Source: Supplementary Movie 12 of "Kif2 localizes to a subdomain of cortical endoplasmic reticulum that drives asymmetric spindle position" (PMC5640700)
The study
The authors use transparent embryos of the ascidian Phallusia mammillata to ask how the cell cortex affects astral microtubules and mitotic spindle position during unequal cell division. They combine live imaging of tagged proteins with treatments that alter microtubules.

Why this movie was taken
It tests a tool, a micropipette meant as a spatially confined source of the microtubule-depolymerizing drug nocodazole, on fertilized eggs before its use on 8-cell embryos. The frame label reads 50 µM nocodazole in 1% agarose in the pipette. Left panel: bright-field, with the pipette to the left of the eggs in the first frame. Right panel: fluorescence of the same field, probably Ens::3GFP (Ensconsin), which labels microtubules. A second egg lies at the right; its fluorescence is faint and its treatment is not stated. Epifluorescence; frames about 10 s apart by the printed clock (read as h:min:s), from 0 to about 11 min. No scale bar is visible.

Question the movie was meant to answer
Does a nocodazole pipette placed beside an egg alter its microtubule labelling, and if so where and when?

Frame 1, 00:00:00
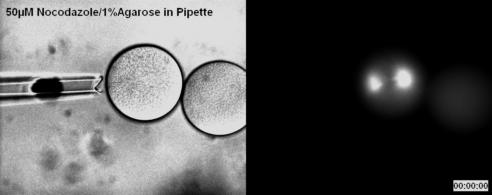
The fertilized *Phallusia* egg is a single large cell whose centrosomes nucleate microtubules, building asters and, in mitosis, a bipolar spindle. Dynamic astral microtubules reach toward the cortex, and the forces on them position the spindle. If the label is Ens::3GFP, Ensconsin's microtubule-binding region concentrates the signal where polymer is dense. Nocodazole binds tubulin dimers and blocks their addition, so dynamic microtubules shorten and are not replaced. The experiment asks whether drug diffusing from the agarose, with the pipette tip almost touching one side of the egg, depolymerizes microtubules, and whether the near side responds first.

The egg now holds two strong microtubule foci lying either side of its centre, roughly along the pipette axis. They are probably the paired asters of the first mitosis, though individual microtubules and chromosomes are not resolved. They lie nearly two-fifths of an egg diameter apart, about 50 µm if the egg is 130 µm wide; the reported *Phallusia* spindle length is 20-30 µm (PMC7290841), so mitosis has probably passed metaphase. The egg is round and has no furrow. Its granular, probably yolk-rich cytoplasm leaves a clear peripheral zone. The focus nearer the pipette is already smaller, with a weaker surround; early drug action, unequal asters or focal depth could explain that. The cores of both foci reach the display ceiling, so a modest loss of dense polymer could at first go unseen. The neighbouring egg shows only faint diffuse signal and no foci, perhaps from little or no probe, so it cannot serve as a microtubule control.

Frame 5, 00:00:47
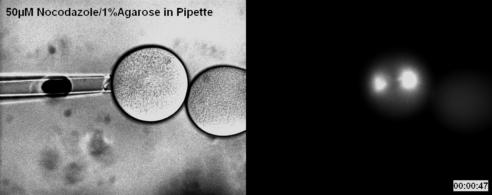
The egg keeps both microtubule foci through the first 47 s, so the nocodazole has not yet caused a clear loss of polymer. The pipette tip now meets the egg surface and has nudged the whole cell along. Both foci travel with it and stay about the same distance apart, so their shift is passive carriage rather than spindle movement. The focus nearer the pipette remains the smaller and dimmer one, but its difference from the far focus has not clearly grown. Faint rays spread from the far focus, and granules in the egg's centre look roughly radially aligned, as expected if asters still organize the cytoplasm, although a small focus change could also sharpen both.

Contact shortens the path for drug leaving the agarose. The delay probably reflects the time nocodazole needs to cross the membrane and build up inside, and dense polymer near centrosomes could mask early loss of sparse peripheral microtubules. The egg remains round and uncleaved.

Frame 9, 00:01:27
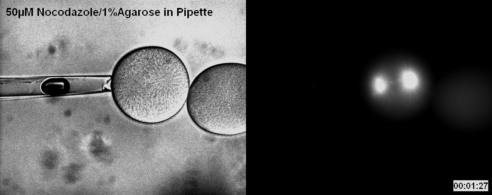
The egg still maintains two strong microtubule foci at 1 min 27 s, about as far apart as before, so nocodazole has not produced a visible loss of polymer, even beside the pipette. The near focus looks larger and brighter than at 47 s, but it gains this abruptly as both egg outlines thin, so a focus shift explains it better than microtubule growth. It also suggests that focal depth contributes to the smaller size of this focus.

The cytoplasm now shows fine radial streaks running from the centre toward the cortex, clearest away from the pipette. Yolk granules probably line up between astral microtubules, so asters may still span much of the egg, although streaks could briefly outlast the polymer. Granules now appear close to the membrane, so the clear peripheral zone described earlier was at least partly optical. A faint signal between the foci could be spindle microtubules, but it is too weak to identify. No furrow has formed.

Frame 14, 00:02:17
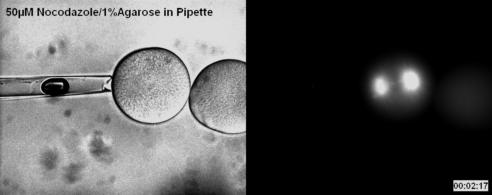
The treated egg keeps its two strong microtubule foci through 2 min 17 s, so nocodazole has still not caused a visible loss of the dense polymer. The focus beside the pipette has not faded relative to the far one, and the spacing between them is unchanged. Both drift very slightly with the whole egg, again passive carriage. A faint signal persists between them, consistent with spindle microtubules but unresolved. Radial granule streaks are less distinct in the egg's centre but remain toward the periphery away from the pipette. Early loss of sparse astral microtubules could begin this way, but the streaks vary with focus, so this is not evidence of drug action.

The neighbouring egg shifts and changes outline, its lower flank near the contact becoming straighter. Cortical contraction, rolling or pressure between the eggs could each do this; without resolved microtubules, it says nothing about nocodazole. The treated egg remains round and uncleaved.

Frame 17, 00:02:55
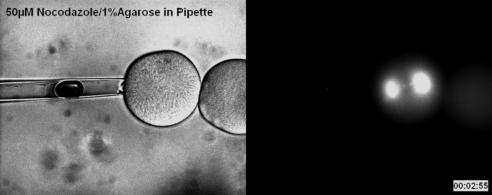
The treated egg begins to flatten its upper flank on the pipette side while keeping both dense microtubule foci. The flank is already a little straighter at 2 min 37 s, before the pipette pushes the egg away late in this interval, and is clearly flatter at 2 min 55 s. Early cortical contraction could do this, as could pressure from the pipette and neighbour; it is not yet a furrow.

Nocodazole has not caused a detectable collapse, even beside the pipette. Both foci travel with the pushed egg at almost unchanged spacing, again passive carriage. Both also become larger and brighter in the single step of the push, and the neighbour does not, so a change in the depth or lighting of the moved egg explains it better than aster growth.

Radial granule streaks are clear again around much of the egg, including toward the pipette. This weakens the idea that their earlier blurring marked early astral loss, although yolk alignment could outlast some polymer. Small faint spots persist between the foci, perhaps spindle-associated microtubules, but their identity is unresolved. The neighbouring egg flattens further at the contact as it is pushed, which favours pressure as a cause of its changed outline.

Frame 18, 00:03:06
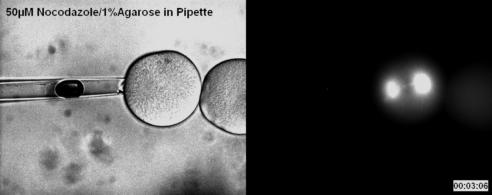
The treated egg keeps both dense microtubule foci at 3 min 06 s, with essentially the same spacing and the same unequal size, so nocodazole still has no clear effect on the centrosomal polymer after more than two minutes of pipette contact. The focus beside the pipette may look slightly smaller, but a change this slight over 11 s falls within the focus-related variation already seen and cannot be called depolymerization.

A faint signal still joins the region between the foci, consistent with spindle microtubules in a bipolar apparatus, though neither fibres nor chromosomes are resolved. The egg's yolk granules look coarser and less radially aligned than at 2 min 55 s. Loss of sparse astral microtubules could disorder them, but the neighbouring egg's granules change texture as well and similar blurring reversed earlier, so a focal shift is more likely. The upper flank on the pipette side remains flattened, so the egg is no longer quite round, but nothing indents it.

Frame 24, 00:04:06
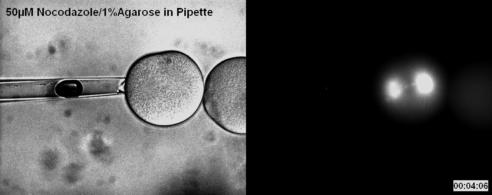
The treated egg goes on flattening its upper flank on the pipette side while keeping both microtubule foci. The change builds through the first part of this minute and then nearly holds, and the cell lengthens slightly along the pipette axis, pushing the neighbour onward. Pipette pressure or cortical contraction could do this. In other cells, microtubule loss activates Rho-driven contractility, but linking that to nocodazole here would be a guess. No furrow indents the egg.

The far focus shifts away from the pipette a little more than the near one, so their spacing grows by about 2%, the first hint that they are not simply carried together. Late spindle elongation fits, as does passive stretching of the cell. The bright core of the near focus shrinks over the last 20 s, which would fit drug arriving from that side. However, the neighbouring egg's faint signal also declines and the far core is at the display ceiling, where a similar small loss would not show.

Granules keep their radial streaks on the far side, and the faint signal between the foci persists, so there is no sign of general microtubule collapse after about three and a half minutes of contact.

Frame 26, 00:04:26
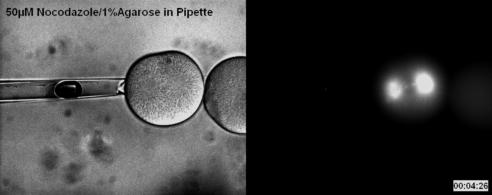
The treated egg keeps both asters organizing its cytoplasm 20 s on, so nocodazole still has not visibly collapsed the microtubules, even beside the pipette. Yolk granules line up more clearly into radial streaks, strongest toward the far cortex. They fan out around two smoother, apparently yolk-poor patches that roughly match the positions of the two foci. This supports reading the foci as aster centres, although a focus shift probably sharpens the pattern and the yolk could stay aligned for a while after polymer loss.

The foci hold their spacing, so the slight separation noted at 4 min 06 s has not clearly continued. The near core dims a little further and drops below the display ceiling, so it begins to look uneven. The surround of the far focus and the neighbouring egg both lose a few percent as well, so this step cannot be assigned to drug arriving from the pipette side. The faint signal between the foci persists. The flank above the pipette stays flattened without forming a clear furrow; pipette pressure and cortical contraction both remain possible.

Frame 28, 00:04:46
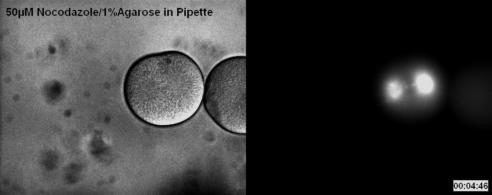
The egg is now free of its nocodazole source: the pipette is withdrawn between 4 min 36 s and 4 min 46 s. From here the egg can respond only to drug already inside it or lingering nearby, and nocodazole generally acts reversibly as it is diluted.

The near focus dims and becomes mottled in successive frames, starting before withdrawal. Drug entering from the pipette side should produce such a loss, but the loss is not yet one-sided: the near core falls by about 4% in these 20 s and the surround of the far focus by about 3%. The core of the far focus looks constant only because it is at the display ceiling. Local depolymerization is therefore possible but not yet separable from a dimming of the whole egg. Fainter signal persists between the foci, and radial granule streaks remain near the far cortex.

The egg neither springs back nor rounds up once released. Its flattened flank becomes straighter still and looks very slightly concave, which argues against direct pipette pressure as the cause and favours cortical contraction, perhaps an early furrow.

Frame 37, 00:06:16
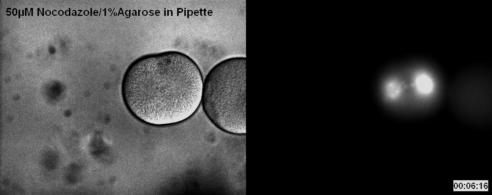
The egg appears to be starting cytokinesis: its flattened flank turns gradually into a shallow notch, deepening after the pipette has gone. The notch lies between the two microtubule foci, a little nearer the weaker one, and the opposite flank straightens slightly. This fits an actomyosin furrow positioned by a bipolar mitotic apparatus, so the flattening that began around 2 min 37 s was probably early cortical contraction rather than mainly pipette pressure. Drug-induced contraction cannot be excluded while the indentation is so shallow and one-sided.

The near focus now fades on its own: its core loses about a tenth of its signal and turns mottled, while the surround of the far focus and the neighbouring egg hold theirs. This is the first clearly one-sided loss. Local depolymerization by nocodazole retained in the egg would explain it, with no recovery in the 90 s since withdrawal, but tilt of the spindle or unequal aster changes at mitotic exit remain possible. The foci separate only marginally, and faint signal between them persists, perhaps midzone microtubules. Radial yolk streaks remain on both sides, so no general collapse is evident.

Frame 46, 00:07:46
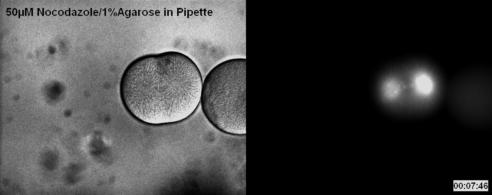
The egg continues into cytokinesis: its notch deepens slowly on the flank where it began, and the opposite flank goes from straight to very slightly concave. Shallow indentation on both sides, between the two foci, favours an actomyosin furrow over a local drug-induced contraction. The egg also lengthens slightly along the axis through the foci, and the near focus moves outward a little with the cell margin, which fits late mitotic elongation or simply the cell's changing shape.

The near focus keeps fading into a diffuse, mottled patch while the far one stays compact and strong, so bleaching of the whole egg is unlikely to explain the loss. Retained nocodazole acting mainly on the pipette side fits, with no recovery some three minutes after withdrawal, but tilt or unequal aster dispersal at mitotic exit remains possible. Faint spots persist between the foci, perhaps midzone microtubules. Radial yolk streaks sharpen toward the far cortex, suggesting that aster remains extensive. Any drug effect is therefore partial, and has not prevented furrowing from starting.

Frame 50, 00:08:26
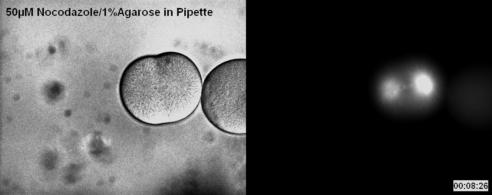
The egg carries on with cytokinesis, but slowly. Over 40 s its notch becomes slightly sharper and the opposite flank stays only faintly concave, so the furrow is still much further along on one side. The broad darker area just inside the notch has appeared as the flank indented and is probably furrowing cortex curving through other depths, which would mean the indentation extends beyond this optical section. The small dark speck within it stayed still while the egg was pushed earlier, so it is not part of the cell. Uneven furrows are common in large eggs, where contraction often starts where the cortex is signalled first, so the asymmetry need not come from nocodazole.

The near focus remains diffuse. Its core holds its brightness while the far surround rises slightly, so relative to the rest of the egg it loses a little more, and there is no regrowth nearly four minutes after withdrawal. Their spacing barely changes. Retained drug could hold the near aster down, though normal aster remodelling at mitotic exit or spindle tilt could also keep it weak. Spots between the foci and radial yolk streaks persist, consistent with enough remaining microtubules to support the furrow.

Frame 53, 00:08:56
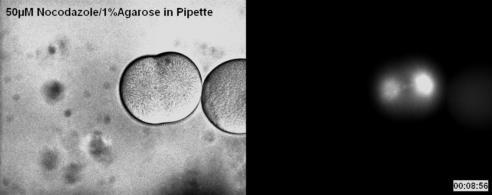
The egg barely changes over these 30 s: its one-sided furrow holds its depth and position between the two foci, and the opposite flank stays only faintly concave. Ingression is therefore slow or briefly paused. A contractile ring working against a large, yolky cytoplasm could progress this slowly, and so could a furrow receiving weak signals from a partly depleted aster, but the movie has no untreated egg to separate these.

The near focus stays diffuse and its core fades by about another 5%, with no regrowth more than four minutes after pipette withdrawal. Persistent nocodazole would explain this, as would normal aster remodelling at mitotic exit. The core of the far focus is at the display ceiling, which could hide modest losses there, but its unsaturated surround has kept its brightness, so bleaching of the whole egg does not explain the near loss. Faint spots between the foci and radial yolk streaks persist, so microtubule organization has not collapsed across the egg.

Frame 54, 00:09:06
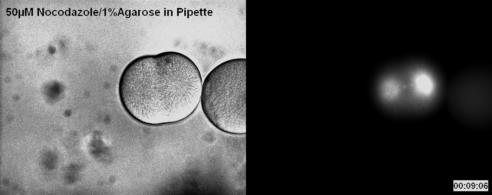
The egg does not visibly advance its cleavage over these 10 s: the one-sided notch between the two microtubule foci keeps its depth, and the opposite flank stays only faintly concave. The contractile ring is therefore still slow or paused, although 10 s is short for ingression across so large a cell.

The focus on the former pipette side remains diffuse, with no regrowth about four and a half minutes after withdrawal, and its distance from the bright far focus is unchanged. Retained nocodazole or normal aster remodelling at mitotic exit would each leave it this way. Radial yolk streaks look a little crisper toward the far cortex, but the neighbouring egg's granules change texture too, so a slight focus shift explains this better than aster growth. Their persistence is still consistent with a far aster that organizes much of its half of the egg.

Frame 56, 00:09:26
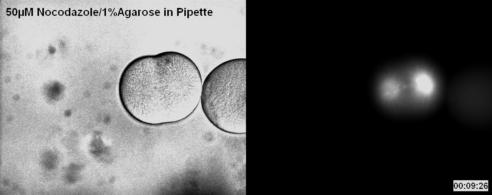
The egg shows no clear change over these 20 s. Its one-sided notch keeps the same depth between the two microtubule foci, and the opposite flank remains only faintly concave. With little ingression since about 8 min 26 s, the furrow is behaving as slow or stalled rather than merely sampled over too short an interval. It has not relaxed either, so cortical tension probably still holds it.

The focus on the former pipette side stays diffuse. Any further dimming is too slight to separate from frame-to-frame variation, and the far focus and the spacing between them are unchanged. Nearly five minutes after withdrawal there is still no regrowth, which fits retained nocodazole but equally an aster remodelled at mitotic exit. The radial yolk streaks look paler only because the transmitted light has brightened across the field, so this is not evidence of astral loss.

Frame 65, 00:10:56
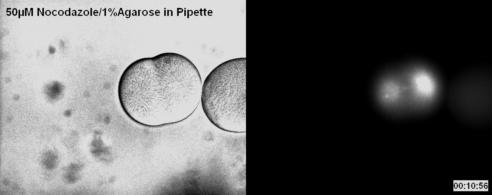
The egg resumes cleavage: its furrow deepens a little between the two microtubule foci, and the opposite flank goes from barely concave to a distinct shallow indentation. The change builds slowly over the 90 s, so the earlier "stalled" reading was too strong; ingression is slow but continuing. Contraction on both sides of the egg fits a ring that started unevenly and is now engaging around more of its circumference, so the retained drug, if present, has not blocked furrow signalling.

The focus on the former pipette side fades a little more while its signal spreads outward, and one small bright point strengthens at the edge facing away from the furrow. This could be a centrosome core exposed as its surrounding aster thins, or limited regrowth as nocodazole washes out; without a rise in the whole focus, recovery is not shown. A point this sharp argues against simple loss of focus. The far focus remains dominant, but its dense core now shrinks too, by about a quarter, although its surround does not dim. That fits asters on both sides remodelling at mitotic exit, the far one later, as well as drug spreading across the egg. Granule streaks persist in both halves, so the near-side loss remains partial.

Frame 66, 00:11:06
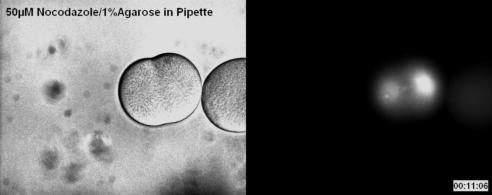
The egg does not visibly advance its cleavage over these 10 s: its furrow and the shallow opposite indentation hold their depth between the two microtubule foci, as expected for such slow ingression. The yolk streaks look stronger only because the transmitted light has dimmed.

The focus on the former pipette side remains weak and diffuse. Its small bright point keeps its place and brightness at the edge away from the furrow, so it is a lasting structure, perhaps the centrosome region, rather than a flicker; it does not show regrowth of the aster around it. The far focus, with its reduced core, and the spacing are unchanged.

More than six minutes after withdrawal, the near aster has therefore not recovered. Its core has lost roughly 30% since the pipette left, a loss that became clearly one-sided only after withdrawal, while signal farther out in that half has risen. Locally delivered nocodazole that partly depolymerized the aster and freed its label could do this, without preventing furrowing. Normal aster expansion and remodelling at mitotic exit could do it too, especially as the far core has begun to shrink. Without an untreated dividing egg, the movie cannot separate them.

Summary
The fertilized egg organizes its cytoplasm with two microtubule asters, probably those of its first mitosis, and these also help place the cleavage furrow. Nocodazole blocks tubulin addition, so dynamic microtubules shorten where the drug enters. At 0 s the egg is round, and its pipette-side focus is already the smaller one. The pipette touches the egg by 47 s, yet both foci persist, moving mainly because the whole egg is pushed. One flank begins to flatten around 2 min 37 s and goes on flattening after the pipette leaves (between 4 min 36 s and 4 min 46 s). From about 3 min 50 s to 4 min 46 s the near focus dims slightly, but so do the far surround and the neighbouring egg. After withdrawal the near core fades alone and becomes diffuse and mottled. The flank is a notch between the foci by 6 min 16 s. The furrow deepens slowly and unevenly, nearly pausing around 9 min, and the opposite flank is clearly indented by 10 min 56 s. The foci move apart by about 12% overall. In the last 90 s or so the far core begins to shrink as well. At 11 min 06 s cleavage is incomplete and the near focus has not recovered. Radial yolk streaks suggest that considerable astral organization remains.

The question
Partly. The microtubule labelling does change, and mainly on the pipette side, but clearly so only after the pipette has gone. The near core loses about 10% between 4 min 46 s and 6 min 16 s and about 30% by 11 min 06 s, while the unsaturated surround of the far focus stays level. Total signal in the near half hardly changes, because label spreads outward: dense polymer is dispersed, or label freed from it diffuses. This fits local, partial depolymerization, but the movie does not prove that nocodazole caused it. Both cores sit at the display ceiling during most of the contact, which could hide an earlier start. The foci were unequal at 0 s, the loss coincides with furrowing, and the far core follows late. In another movie of this study (Supplementary Movie 7, 8-16 cells, a different microtubule marker), spindle poles fade unequally within minutes around division without drug, although focus may contribute. A drug-free pipette on a dividing egg is needed.

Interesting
First, the egg furrows between its foci although one has faded. A 10 µM bath fully depolymerizes spindles and blocks cleavage in Phallusia embryos (PMC7290841), so the dose here was probably small or came too late. Cleavage signals may need only one strong aster plus midzone microtubules, or enough near-side polymer may survive. I am confident of the furrow, but not of the cause. Stronger local doses with confocal imaging of microtubules and active RhoA would test this.

Second, the furrow starts on one flank and the other follows minutes later. One-sided ingression is normal in the C. elegans zygote (PMC12013513); here it could be normal too, or reflect asymmetric astral signalling, an off-centre spindle or the pipette. The asymmetry is clear; its origin is uncertain. Comparing untreated eggs with eggs touched by drug-free and drug-loaded pipettes while imaging myosin would help.

Third, the near focus stays weak for over six minutes after withdrawal, although nocodazole is generally reversible, and a lasting bright point remains inside it. Drug could be retained in yolky cytoplasm, or the aster could be dispersing normally at mitotic exit around a surviving centrosome. I am fairly sure that there is no clear recovery, but not why. Pulsing the drug earlier in mitosis and imaging EB1 comets during washout would separate these.

